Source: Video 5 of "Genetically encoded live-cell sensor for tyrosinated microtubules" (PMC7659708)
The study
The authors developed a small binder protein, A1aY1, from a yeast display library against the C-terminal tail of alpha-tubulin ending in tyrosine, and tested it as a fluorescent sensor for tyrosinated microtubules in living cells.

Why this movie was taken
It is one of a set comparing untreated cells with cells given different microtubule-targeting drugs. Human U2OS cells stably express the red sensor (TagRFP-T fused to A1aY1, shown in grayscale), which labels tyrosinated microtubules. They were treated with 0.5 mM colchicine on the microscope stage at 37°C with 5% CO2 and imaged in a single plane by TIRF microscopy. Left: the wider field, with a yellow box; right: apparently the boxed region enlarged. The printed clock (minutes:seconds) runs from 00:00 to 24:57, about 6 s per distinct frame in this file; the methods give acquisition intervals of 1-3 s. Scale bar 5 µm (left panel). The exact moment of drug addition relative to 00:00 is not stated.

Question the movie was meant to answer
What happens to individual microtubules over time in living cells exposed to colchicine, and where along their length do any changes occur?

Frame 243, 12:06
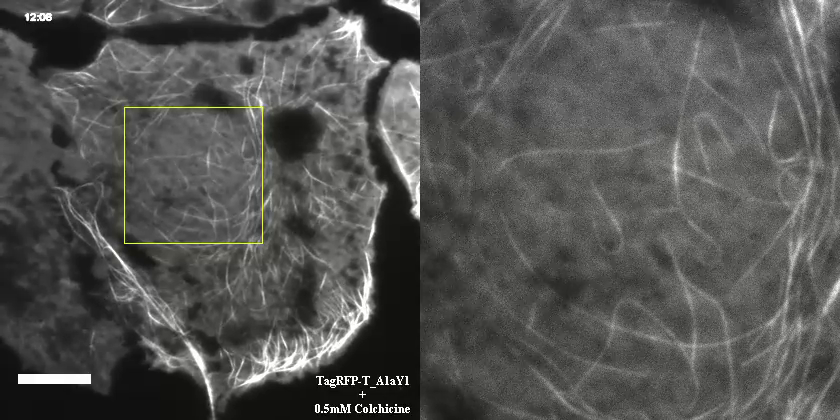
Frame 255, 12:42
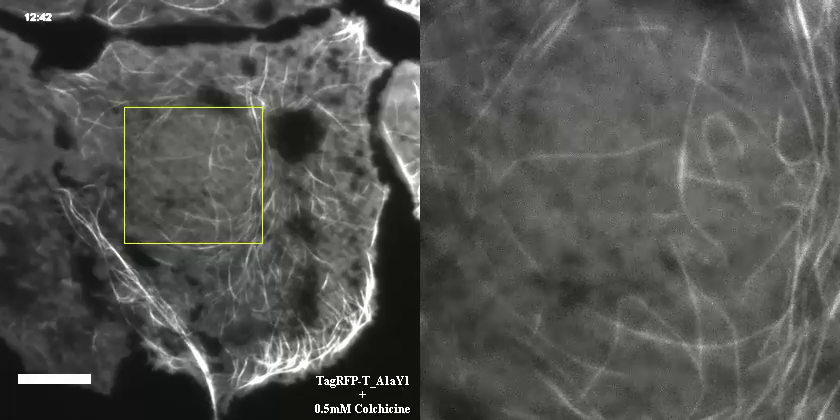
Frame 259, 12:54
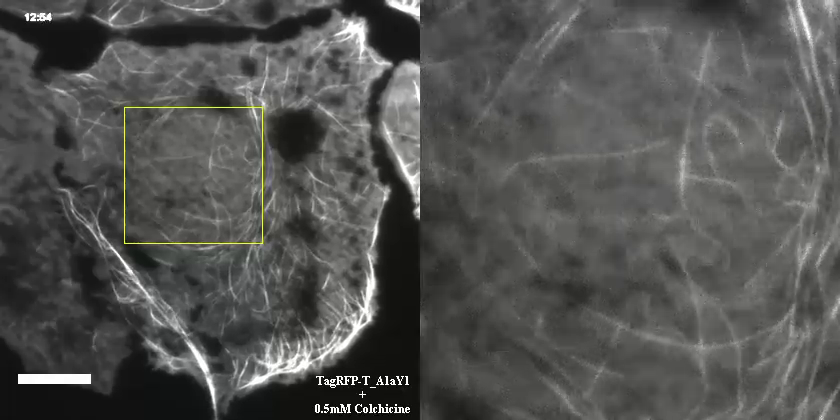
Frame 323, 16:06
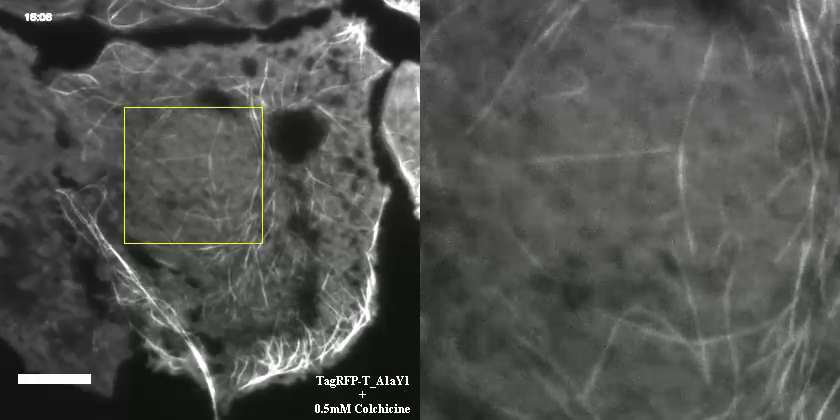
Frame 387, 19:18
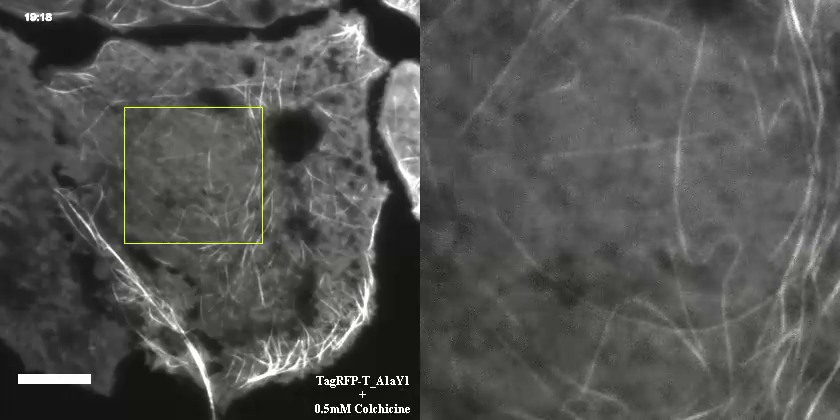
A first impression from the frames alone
A small bright node stays at one place on the bundle for about 14 minutes while loops come and go on both sides of it. Seen: from about 10:00 the J-shaped hook ends at a compact bright spot on the bundle. A second loop attaches just below it by 11:24 and is still there at 16:06. The spot is recognisable at nearly the same position at 13:33, 15:00, 20:00, 21:24, 22:51 and 24:15, after most attached filaments have gone. The notes follow the hooks but not this site. Inference: it may be a fixed crosslink, a cortical or adhesion-linked anchor, or a motor cluster that holds one end of a filament while forces push the rest, which would explain why loops form beside it. A local stack of crossing filaments is the plain alternative, but such a stack should move or fade as its members slide and vanish.

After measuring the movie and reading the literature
Bright microtubule "anchor" is probably overlapping filaments
A bright spot on one microtubule bundle in a colchicine-treated cell is real, but it drifts with everything around it and is about as bright as ordinary filament crossings would be, so it is more likely an overlap of filaments than a fixed anchor, although a hidden linker cannot be ruled out.

Tests that failed or could not be run come first. No second marker exists, so a linker, adhesion or motor cannot be tested. Loop starts were not tested against chance. Persistence cannot be called unusual: in this crowded movie, long blob tracks were as common in a flipped-frame null. And there is one node in one cell.

What is seen: a bright junction on the bundle from about 10:51 to 24:36. The spot at 10:00-11:24 is a different one, about 0.5 µm away, where the hook crosses another loop.

The node is not fixed. From frame 218 to 290 it moved about 0.4 µm and later drifted back, while the image field did not slip. It moved with the bundle (r=0.98), but so did the hook and part of a filament about 3 µm away (r=0.97). A whole region of the cell shifted. This argues against a point fixed to the coverslip. It does not show that the filaments are linked, nor exclude an anchor on something that moved too, such as the nucleus. In the last minutes node and bundle were both nearly still.

The brightness needs no special material. The node is 0.84 (disc) or 0.95 (ridge) of the upper plus lower filament, and exceeds their sum in 1 of 18 and 7 of 21 samples. Two control crossings gave 0.70-0.78 and 0.91-1.27. The node is thus ordinary, but the spread is wide enough to hide a modest extra source.

Loss of members gives a mixed answer. When the upper filament faded at the end (frames 492-500), the node's right half faded too, while the lower bundle stayed bright until at least frame 498. But when another upper filament vanished at about frame 345, the node dimmed and survived. Between frames 412 and 468 the upper filament dimmed fourfold without dimming the node, and node signal tracked neither filament. These results speak against a simple two-filament sum and keep a crosslinked overlap possible, perhaps held by the sensor itself, which the authors report can bundle microtubules at high expression.

The paper shows the region in Fig. 7C without marking the site. Bending against pinning points in living cells was already shown with photobleached marks (PMC4790857). My reading is an ordinary, possibly linked, overlap of filaments; the cause of its persistence is untested.

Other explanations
(1) Overlap actively held by a crosslinker, endogenous or the sensor itself, about 20%. For: it survives a change of members, and node signal holds while the upper filament dims. The paper says high sensor expression causes occasional bundling and gives sensor/tubulin ratios of 1.55 and 2.93 (Fig. S3). Against: no excess brightness is required; co-movement is regional, so it is no evidence of linkage.
(2) Anchor, about 5%. A point fixed to the coverslip, such as an adhesion, is contradicted by the 0.4 µm drift. An anchor on a structure that moves with the region, such as the nucleus or cortex, is not excluded, because the whole neighbourhood moved. Against both: the final fading with the upper filament.
(3) Motor cluster holding one end, about 2%. For: loops appear nearby. Against: the early hook ended about 0.5 µm away; no motor marker.
(4) Imaging artefact, about 1%. Against: no field slip and visible continuity.

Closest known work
PMC4790857 (opened at keyword passages), Kent et al. 2016: in living LLC-PK1 cells local bends form as microtubule is transported towards stationary, transient pinning points; dynein inhibition reduces bends. Same: bends beside a place that holds a microtubule. Different: photobleached marks proved transport and pinning there; here there are no marks, one site, and the site drifts with its surroundings. Left as new: only the persistence of one junction under colchicine, n=1, without mechanism.
PMC10095862 (opened at keyword passages): review of katanin targeting; crossovers as special sites (tubulin incorporation in PtK2 cells, severing in plants). Different: no persistent bright node or loops.
PMC8213705 (abstract only): vimentin stabilises microtubules in vitro; untested possible linker.

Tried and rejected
Blob-lifetime comparison across V5, V3, V4, V6, then stricter linking and a flipped-frame null (V5, V3, V4): in V5 the null gave 156 tracks of 2 min or more against 100 real, so lifetimes cannot single out this node. Horizontal-cut flux had uneven background; replaced by ridge flux and disc flux with injected spots. Correlation of node flux with each filament's flux came out near zero and counts against a simple sum. Co-movement as evidence that filaments are linked: rejected after a filament about 3 µm away moved the same way. In a check the right-upper-filament tracker jumped to the left filament and its value (r=-0.05) is not used. Loop starts against chance: not run, one site and few loops.

